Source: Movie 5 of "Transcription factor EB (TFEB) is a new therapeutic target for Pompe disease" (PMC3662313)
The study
Pompe disease mice lack the lysosomal enzyme acid alpha-glucosidase (GAA-/-), so glycogen accumulates in lysosomes, and autophagic debris builds up in skeletal muscle. The authors overexpress TFEB, a regulator of lysosomes and autophagy, in muscle cells and mice and test what it does to both.

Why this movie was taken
It is a control without added TFEB, for comparison with TFEB-transfected fibres. It shows a live single fibre isolated from the flexor digitorum brevis muscle of a 3-4 month-old GFP-LC3:GAA-/- mouse, 4-6 days after electroporation with mCherry-LAMP1 only. Green: GFP-LC3, which labels autophagosomes. Red: mCherry-LAMP1, which labels lysosomes. Yellow: overlap of the two. Single panel, confocal time-lapse, 80 frames. The printed clock runs from 00:00 to 13:10, most likely hours:minutes, so about 10 min per frame. No scale bar is given.

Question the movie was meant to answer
In a Pompe fibre without added TFEB, how do the LC3 and LAMP1 signals behave over long imaging, and do they come together?

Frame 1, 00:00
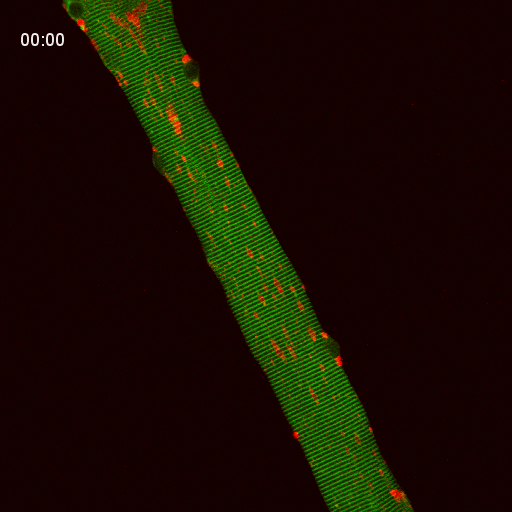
This is a single flexor digitorum brevis fibre, a multinucleate cell packed with myofibrils, whose lysosomes must work in the narrow spaces between contractile bundles. Normally, LC3-coated autophagosomes enclose cytoplasm, including glycogen, and fuse with LAMP1-bearing lysosomes, where acid alpha-glucosidase breaks glycogen down. Without that enzyme, glycogen stays trapped, lysosomes swell, and autophagic material accumulates. The movie asks whether the two compartments meet and clear when no TFEB is added.

At the start the fibre is structurally intact: GFP-LC3 forms regular cross-bands, probably a largely soluble pool distributed by the sarcomere lattice rather than autophagosomes, as few discrete LC3 puncta stand out. Lysosomes are abundant, and many are enlarged and spindle-shaped along the fibre axis, as expected if swollen organelles are squeezed between myofibrils. Others cap the poles of the peripheral nuclei, which bulge from the surface and hold little GFP-LC3. A large cluster in the fibre interior, and another near the end at the edge of view, mix LAMP1 with some LC3, so they may be early autophagic buildup. Overlap could mean fusion, stalled contact, or just LAMP1 lying over the banded LC3; one frame cannot tell. The cross-bands are locally disordered near one nucleus, perhaps from misaligned myofibrils.

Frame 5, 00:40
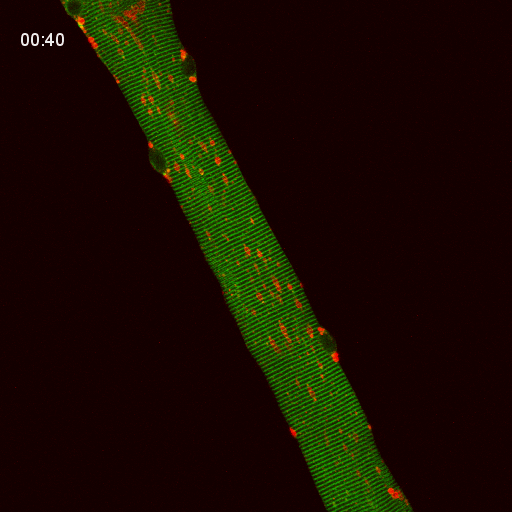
The lysosomes are mostly staying put: over 40 minutes, nearly all the LAMP1 spindles between the myofibrils and the caps at the nuclear poles can be matched one to one, keeping their size and spacing while the whole fibre slips lengthwise by just under one cross-band. That fits swollen, glycogen-filled organelles wedged in the contractile lattice, with little room to travel or meet autophagosomes.

The exception is the large interior cluster, whose LAMP1 and LC3 overlap fades steadily until only faint remnants remain. I would not call this clearance: over the same period the nucleus near the disordered cross-bands shows a fuller profile and LAMP1 structures sharpen along its flank, so the optical plane has probably shifted through the fibre.

Near the disordered cross-bands, a small LAMP1 body with an LC3-rich centre is now visible, and LC3 and LAMP1 overlap at one pole of that nucleus. The small body could be an autophagosome inside or fused with a lysosome, but it may simply have come into the plane. The cross-bands remain regular, so the fibre has not contracted or broken down.

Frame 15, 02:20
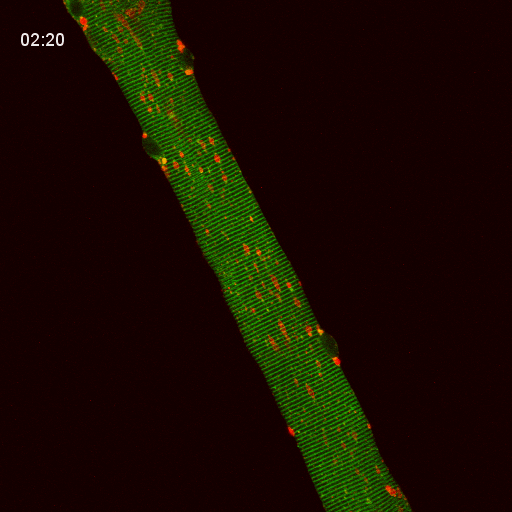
LC3 and LAMP1 are coming together mainly beside the nuclei, while lysosomes between the myofibrils remain nearly fixed. The overlap already present at one pole of the nucleus near the disordered bands becomes a compact, bright body by 01:50 and is still there at 02:20. An autophagosome has probably docked or fused with a lysosome there. If fused, the lasting GFP signal would suggest slow acidification or digestion, since acid normally quenches GFP [PMC4207750], but a cluster shifting into focus could look similar. LC3 overlap also strengthens at one pole of the nucleus farther along the opposite flank.

New autophagosomes may also be starting to form in the lattice: small LC3 puncta between the cross-bands stay few until about 02:00, then roughly double by 02:20.

The nuclei themselves are creeping. Two slide along the fibre surface in the same direction by about two cross-bands, past lysosomes and cross-bands that barely move, and a third edges slightly the other way. Their LAMP1 caps travel with them, so these lysosomes are probably tethered to the nuclei, perhaps by microtubules, which in muscle are organised from the nuclear surface [PMC5640514]. The intact banding argues against contraction as the cause.

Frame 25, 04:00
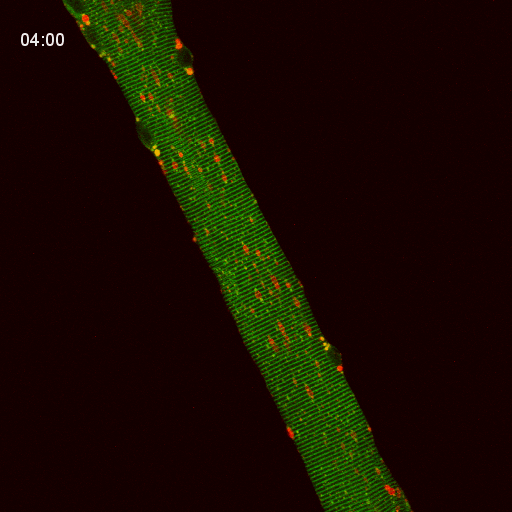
Autophagosomes are now probably gathering with lysosomes at the nuclear poles, with no sign yet of clearance. The overlap body beside the nucleus near the disordered bands persists and gains a smaller neighbour. On the opposite flank, one overlap patch resolves into a short row of LC3- and LAMP1-positive bodies. This could be arrival, splitting or spreading along the nuclear edge, and GFP that lasts this long still fits docking or poor acidification.

These two nuclei slide in opposite directions by a few cross-bands while the lattice holds still, which rules out whole-fibre drift and suggests motors acting on each nucleus. In both, the overlap bodies follow at the trailing pole.

Small LC3 puncta also become more visible between the cross-bands and along the flank near the fibre end, perhaps new autophagosomes. An interior lysosome group regains some LC3 overlap, although focus could explain this. The large intermyofibrillar lysosomes stay put, so meeting remains mostly perinuclear.

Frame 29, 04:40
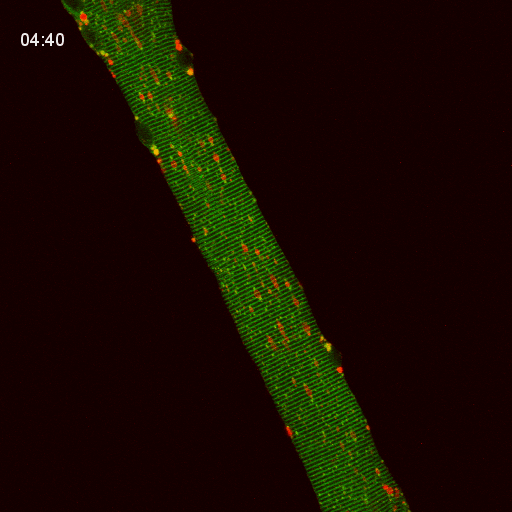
Autophagic bodies are clustering more tightly at the nuclear poles, still without sign of clearance. Beside the nucleus on the opposite flank, separate LC3- and LAMP1-positive bodies shuffle against one another until 04:30, and by 04:40 most form one compact clump, with one LAMP1-richer body still apart. Tethering or fusion of neighbouring autolysosomes would explain this, but this nucleus also dims, so a small focus shift could be blurring them together. Near the fibre end, scattered LC3 puncta along the flank also draw into a small cluster close to a nucleus, probably a similar gathering.

The body near the disordered bands keeps its smaller neighbour and its GFP, so any fusion there has still not led to visible digestion.

The nuclei have nearly paused, shifting by less than about one cross-band, so their sliding is intermittent. The intermyofibrillar lysosomes hold position and mostly lack LC3, which keeps the two compartments largely apart within the contractile lattice.

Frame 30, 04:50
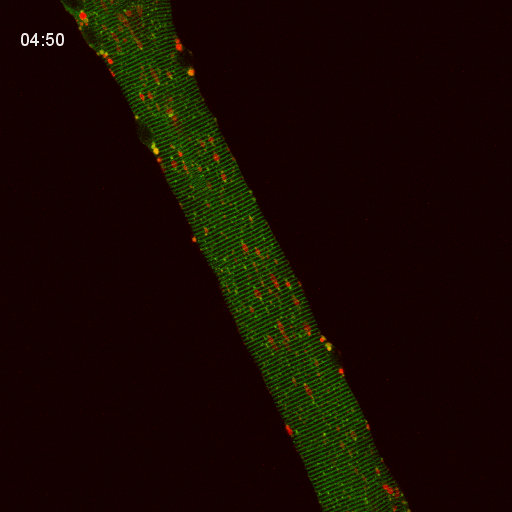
The lysosomes and autophagosomes remain largely stalled, with only small rearrangements at the nuclear poles. On the opposite flank, the LAMP1-richer body beside the clump now shows stronger LAMP1 and less LC3. GFP quenching in an acidifying autolysosome could produce this, but so could a lysosome turning or moving into the plane, and a single 10-minute step cannot separate these. Its LC3-rich neighbour still looks lobed, so the clumping seen at 04:40 was probably close contact rather than complete fusion.

Beside the nucleus near the disordered bands, the overlap body and its LC3-richer neighbour sit end to end and keep their GFP, again without visible digestion.

GFP-LC3 dims along the whole fibre, cross-bands included, while most LAMP1 bodies hold their brightness. A change this sudden and uniform is probably a focus or detection shift, not LC3 turnover. The intermyofibrillar lysosomes and nuclei barely move.

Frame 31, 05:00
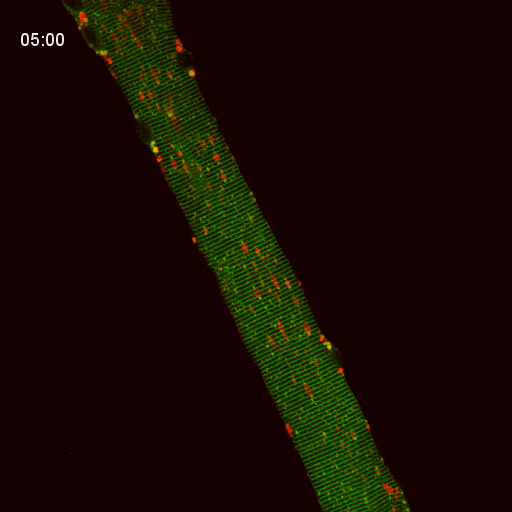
The lysosomes and autophagosomes stay stalled, and this interval changes little. GFP-LC3 recovers somewhat along the fibre, cross-bands included, so the dimming at 04:50 was a brief focus or detection change rather than LC3 loss.

At the nuclear pole on the opposite flank, the LC3- and LAMP1-positive clump again resolves into at least two touching bodies, which supports docking or close packing over complete fusion. The LAMP1-richer body beside it keeps a small LC3-bearing neighbour and shows no further LC3 loss, so the case for quenching in an acidifying autolysosome gets no stronger. The paired bodies near the disordered bands also keep their GFP.

Between the myofibrils, several fixed lysosomes show LAMP1 as a rim around a paler centre. This fits a limiting membrane stretched around a swollen lumen, probably filled with undigested glycogen, although glycogen itself is unlabelled. Organelles this distended would be hard to move through the lattice.

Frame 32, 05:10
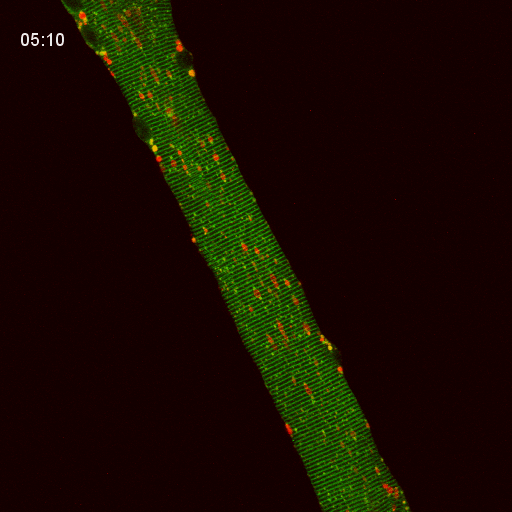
The lysosomes and autophagosomes still show no clearance. The main change is at the nuclear pole farther along the opposite flank, where the LC3- and LAMP1-positive clump opens into a short string of smaller bodies along the nuclear edge. Loosely tethered vesicles sliding past one another would do this, and it again argues against complete fusion into one autolysosome, although a small focus change could also separate them.

Beside the nucleus near the disordered bands, the LC3-richer neighbour draws slightly away from the overlap body, leaving a narrow neck where both signals fall. Both keep their GFP, so this pair was docked or closely packed rather than fused. The LAMP1-rich lysosome just beyond remains largely LC3-free, and a tiny LC3 punctum with little LAMP1 now shows in the gap before it, perhaps a small autophagosome waiting there.

GFP-LC3 returns along the whole fibre to its 04:40 level and two nuclei gain crisper outlines, so the dimming at 04:50 and 05:00 was a focus or detection change rather than LC3 loss. Through it, LC3 puncta between the cross-bands have kept increasing. The intermyofibrillar lysosomes hold their places.

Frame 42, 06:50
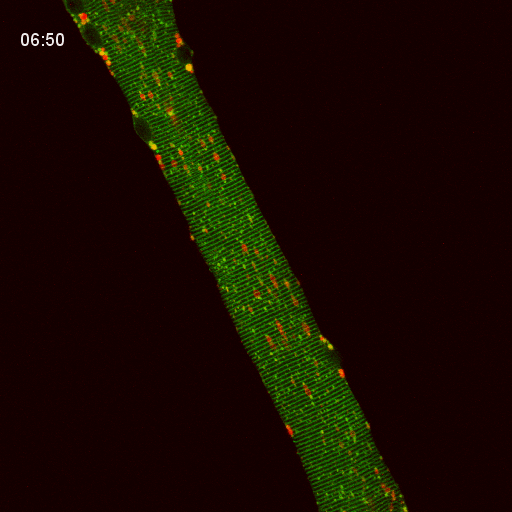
Autophagosomes are multiplying in the lattice: strong LC3 puncta between the cross-bands nearly double over this interval, along much of the fibre. New formation or slower removal could explain this; the rise is too steady to be a focus change alone. Most lack obvious LAMP1, but a minority of the fixed intermyofibrillar lysosomes, about one in seven by 06:50, now carry LC3 above the surrounding level, against about one in sixteen at 05:10. Meeting has therefore begun inside the lattice as well as at the nuclei, perhaps because autophagosomes form beside lysosomes that cannot travel.

Beside the nucleus near the disordered bands, the overlap body and its LC3-richer neighbour press back together by 05:30 and stay in contact through 06:50, still as two lobes. This suggests tight docking, with no evidence of complete fusion. Their GFP persists, and the LAMP1-rich lysosome beyond remains separate and LC3-poor. The body trailing the nearer opposite-flank nucleus becomes richer in LC3, perhaps because more autophagosomes have docked.

That nucleus and the one farther along the same flank creep apart by about one cross-band each, judging by their polar lysosomes, so slow sliding has resumed.

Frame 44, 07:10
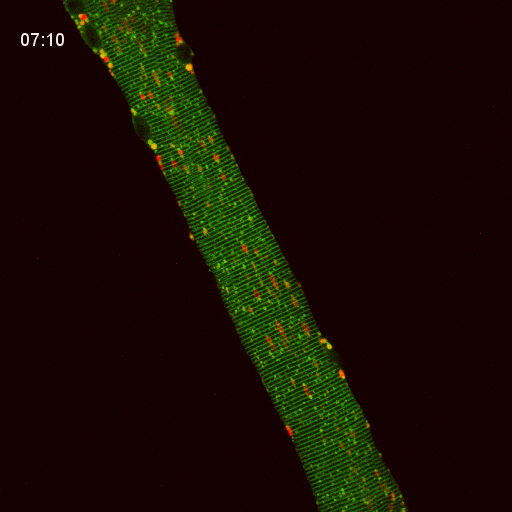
Autophagosomes and lysosomes at the nuclear poles are still touching without merging, and 20 minutes change little. Beside the nucleus near the disordered bands, the overlap body keeps its two lobes: an LC3-richer one against the nucleus and a LAMP1-bearing one beyond it. They remain in contact, so tethered or docked neighbours still explain them better than one fused autolysosome. Both keep their GFP, the tiny LC3 punctum stays just beyond them, and the next LAMP1-rich lysosome remains separate and LC3-poor. The nucleus shows no movement beyond a small fraction of a cross-band.

The overlap body trailing the nearer opposite-flank nucleus also holds both signals, with no sign of acidic quenching. In the fibre interior one lysosome group blurs, which suggests a slight focus change rather than a loss of organelles.

LC3 puncta still fill the spaces between cross-bands and go on increasing slightly, while the intermyofibrillar lysosomes remain fixed. Autophagosomes are thus still accumulating faster than they disappear from view.

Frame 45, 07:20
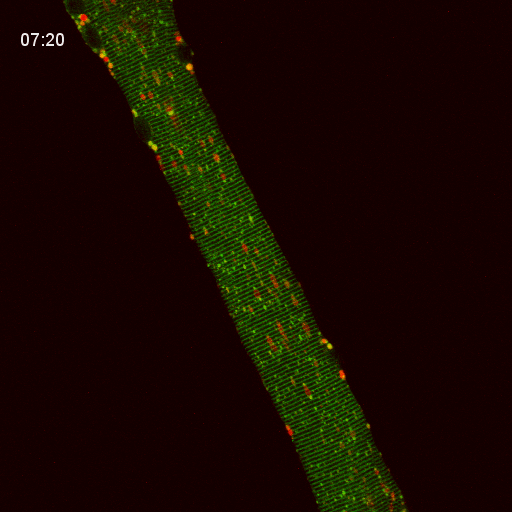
The lysosomes and autophagosomes remain in contact without visible clearance. In the fibre interior, the group that blurred at 07:10 sharpens into a rounded LC3-rich body abutting LAMP1-bearing lysosomes. That looks like an autophagosome docked on a lysosome without complete mixing, though a return to focus best explains why it reappears, so it need not be a new meeting.

GFP-LC3 dims along the whole fibre, cross-bands included, as it did at 04:50. The overlap body trailing the nearer opposite-flank nucleus therefore looks more LAMP1-rich now, but because the lattice loses GFP too, this is no evidence of acidic quenching. The pair beside the nucleus near the disordered bands remains LC3-rich, still as two bodies.

That pair and the LC3-bearing cap at the nucleus's other pole both move by about a quarter of a cross-band, too little to count as sliding. The LAMP1-rich lysosome beyond also dims, and the LC3 punctum before it is lost from view, so this flank has probably drifted partly out of focus. The intermyofibrillar lysosomes remain fixed.

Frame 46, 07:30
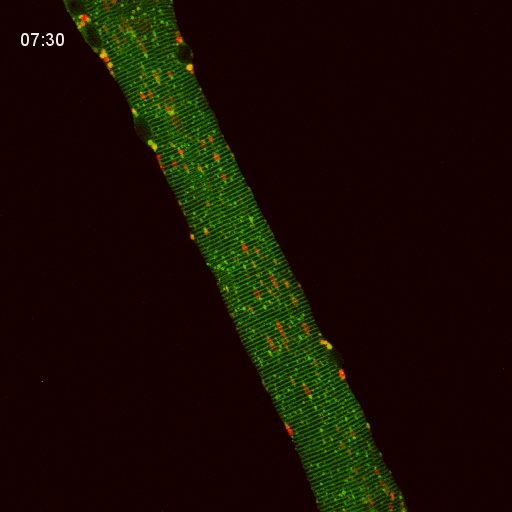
The autophagosomes and lysosomes remain paired without visible clearance, and this interval mainly removes a false hint of digestion. GFP-LC3 returns along the whole fibre, cross-bands included, to its 07:10 level, and both opposite-flank nuclei regain clearer profiles, so focus or detection has recovered. As it does, the overlap body trailing the nearer of those nuclei regains its LC3 signal. Its LAMP1-rich look at 07:20 was therefore not acidic quenching.

At the nucleus farther along that flank, the LAMP1-richer and LC3-richer bodies now touch as one lobed shape, but similar contacts have parted before, so this need not be fusion. Beside the nucleus near the disordered bands, the pair stays distinct and LC3-rich. The tiny LC3 punctum between it and the next lysosome returns to view, so it has persisted there rather than newly formed. The lysosome itself is still dim, probably not yet back in the plane.

The interior LC3-rich body still abuts its lysosomes without clear mixing, and the intermyofibrillar lysosomes stay fixed.

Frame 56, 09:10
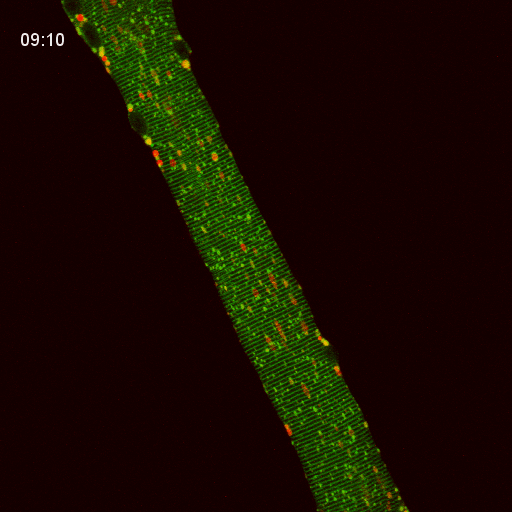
The surge of autophagosomes continues and now reaches the lysosomes inside the lattice, still without evident clearance. Strong LC3 puncta increase by more than half, and most still lack LAMP1. The fixed intermyofibrillar lysosomes also gain LC3: about four in ten now exceed their surroundings, up from a quarter at 07:30. Because the lysosomes do not travel, autophagosomes probably form beside them or move the short distance to dock.

Beside the nucleus near the disordered bands, the pair packs more tightly, yet its LC3-richer lobe remains recognisable against the nucleus at 09:10. Beyond it, the LAMP1-rich lysosomes resolve into two round bodies with an LC3-bearing one wedged between them, and the nearer lysosome begins to gain LC3.

The body trailing the nearer opposite-flank nucleus enlarges while its GFP wavers without lasting loss. At that nucleus's other pole, the LAMP1 cap dims and an LC3-rich body stands in its place, perhaps after docking, though a tilt out of focus could do the same.

All three nuclei creep the same way by about half to one and a half cross-bands. The one farther along the opposite flank has thereby reversed direction, carrying its polar bodies.

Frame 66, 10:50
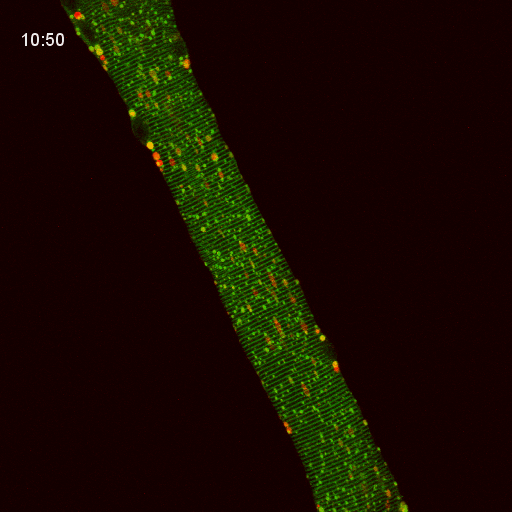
Autophagosomes are merging into or packing against lysosomes at the nuclear poles, but GFP-LC3 persists, so clearance is still not evident. Beside the nucleus near the disordered bands, the LC3-richer lobe and the overlap body become one rounded body carrying both signals by about 10:20–10:30 and stay so at 10:50. That is the best candidate for fusion so far, although rotation of one lobe behind the other could mimic it.

The two lysosomes beyond change as well. The LC3-bearing body wedged between them is no longer distinct from about 09:30, and the nearer lysosome's own GFP more than doubles from its 08:50 level, peaking near 10:10. With LAMP1 still bright, mCherry fading cannot explain that; docking or fusion could. The two also sit closer together. The nucleus creeps toward them by one to two cross-bands, mostly between 09:40 and 10:30, and the cap at its other pole gains an LC3-rich rim.

The nucleus farther along the opposite flank moves its leading pole the other way by just under one cross-band. There an LC3-rich body lies against a LAMP1-rich lysosome, unmixed.

LC3 puncta go on increasing and remain mostly LAMP1-poor, while nearly half of the fixed intermyofibrillar lysosomes are LC3-rich.

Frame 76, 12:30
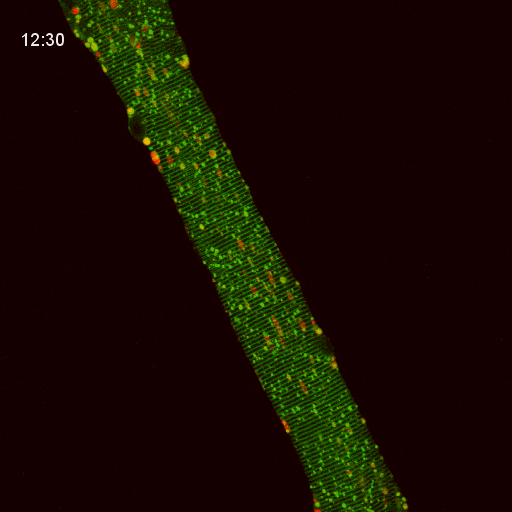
Autophagosomes keep accumulating and now carry LC3 onto most lysosomes, still without convincing clearance. LC3 puncta continue to increase and many are now larger round bodies. About six in ten of the fixed intermyofibrillar lysosomes are LC3-rich, one of them rounder as well, so docking or fusion inside the lattice is widespread even though most puncta remain free of LAMP1.

Near the disordered bands, the two LAMP1-rich lysosomes close up by 12:00 and stay as one lobed body, which suggests close docking or homotypic fusion, although a seam-like mix of signals persists inside. The overlap body by the nucleus stays single and draws slightly back, so the tiny LC3 punctum between them stands out again. The nucleus's advance has therefore stalled or slightly reversed.

The whole fibre shifts by about half a cross-band. The leading pole of the nucleus farther along the opposite flank moves well beyond that. At its trailing pole, the LAMP1- and LC3-bearing bodies dim abruptly at 11:00 and stay dim; so sudden a step suggests they left the plane rather than being digested.

Small LC3-rich bodies gather around the body trailing the nearer nucleus, making it lobed by 12:30, as further docking would. LC3-rich bodies also cluster along the flank near the fibre end.

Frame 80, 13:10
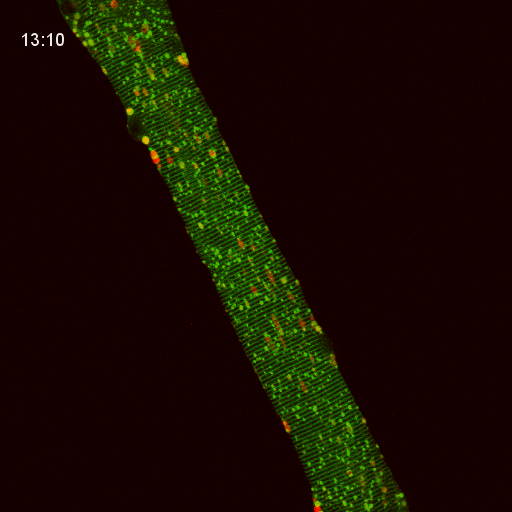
The fibre ends with autophagosomes and lysosomes side by side but not cleared. Beside the nucleus near the disordered bands, the two LAMP1-rich lysosomes stay joined, yet their unequal signals remain in separate lobes, favouring docking over the complete fusion I considered at 12:30. The overlap body and small LC3 punctum next to them also persist. The whole fibre wobbles slightly, so this nucleus shows no convincing motion of its own.

The nucleus farther along the opposite flank creeps on by a fraction of a cross-band, and the LC3-rich bodies at its leading pole now form a short string. The body trailing the nearer nucleus remains lobed and keeps its GFP. The LC3 cluster along the flank near the fibre end loosens, through dispersal or a change of plane.

Over 13 hours, then, this untreated Pompe fibre undergoes a surge of autophagosomes. They meet lysosomes first at the nuclear poles and later between the myofibrils, where nearly immobile lysosomes mostly become LC3-rich. Yet about three quarters of the LC3-bright area is still free of LAMP1, and GFP persists where the two overlap. That fits autophagosome supply outrunning delivery and digestion, although flux itself was not measured.

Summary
In muscle, autophagosomes carry cytoplasm and glycogen to lysosomes, where acid alpha-glucosidase degrades the glycogen. This fibre lacks the enzyme. At 00:00 its LAMP1 lysosomes are enlarged, lying between myofibrils or capping nuclear poles, while GFP-LC3 is mainly in regular cross-bands. The main event is a surge of autophagosomes: LC3 puncta start to increase from about 02:00 and rise steadily, with LC3-bright structures covering under 1% of the fibre interior until 02:20, 4% at 06:50 and 10% at 13:10. Formation exceeding removal would explain this, although flux was not measured. Intermyofibrillar lysosomes scarcely move relative to the lattice, probably because swollen organelles are wedged there. LC3 and LAMP1 meet first at nuclear poles, clearly from about 01:50, where bodies dock, part and repack. One pair drew apart at 05:10, touched again by 05:30 and became a single rounded body by about 10:30. From 06:50 onward LC3 also appears on intermyofibrillar lysosomes. Nuclei creep intermittently, carrying many polar bodies. GFP persists where the signals overlap, consistent with docking or poor acidification, and no lasting clearance is evident. Cross-bands persist, so the fibre stays structurally intact.

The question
Yes, but incompletely. Nuclear-pole bodies dominated by LAMP1 at 00:00 give way to clear overlap by 04:40, which persists at 13:10. Of 47 intermyofibrillar lysosomes followed throughout, almost none is LC3-rich at 04:40, about 15% are at 06:50, 43% at 09:10 and 64% at 13:10, against 10% for nearby positions. Even so, about three quarters of the LC3-bright area lies outside LAMP1 at the end. Overlap cannot distinguish docking from fusion. The brightest bodies reach the display limit, so modest quenching could be missed, and a single plane and focus shifts limit the count of meetings. In other Pompe fibres, fusion was nearly absent within regions of autophagic buildup [PMC4135233]; this fibre shows no lasting buildup in the plane. In the study's TFEB counterpart (Movie 6), about 70% of LC3-bright area lies on LAMP1 late on, but a second untreated fibre (Movie 2) reaches about 60% with denser lysosomes, so single fibres cannot isolate TFEB's effect.

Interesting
First, nuclei slide by several cross-bands, sometimes in opposite directions, along a nearly still lattice (00:00–04:40); one then reverses after about 08:30. Nuclei of cultured muscle fibres also alternate movement with long pauses [PMC8500715]. Microtubule motors may move them and tether the polar lysosomes. I am fairly confident of the movement, but the mechanism is a guess. Nocodazole or kinesin-1 knockdown, with labelled nuclei and lysosomes, would test it.

Second, LC3 puncta grow in number and size while the fibre's median GFP falls by about 10%. Banded GFP-LC3 may be recruited to autophagosomes, perhaps in response to culture or imaging stress; a neighbouring fibre without mCherry-LAMP1 in Movie 2 also gains puncta. The surge is clear; transfer is uncertain because bleaching could dim the bands. Lipidation-defective GFP-LC3, fibres imaged only at the start and end, and bafilomycin flux measurements would help.

Third, lysosomes that do not move still become LC3-rich, hours after the nuclear poles. Autophagosomes may form beside trapped lysosomes or travel to them. I am confident of the gain, less so of its cause or whether membranes fuse. Three-dimensional tracking with a pH-sensitive LC3 reporter, in wild-type and Pompe fibres, could separate access, fusion and acidification.

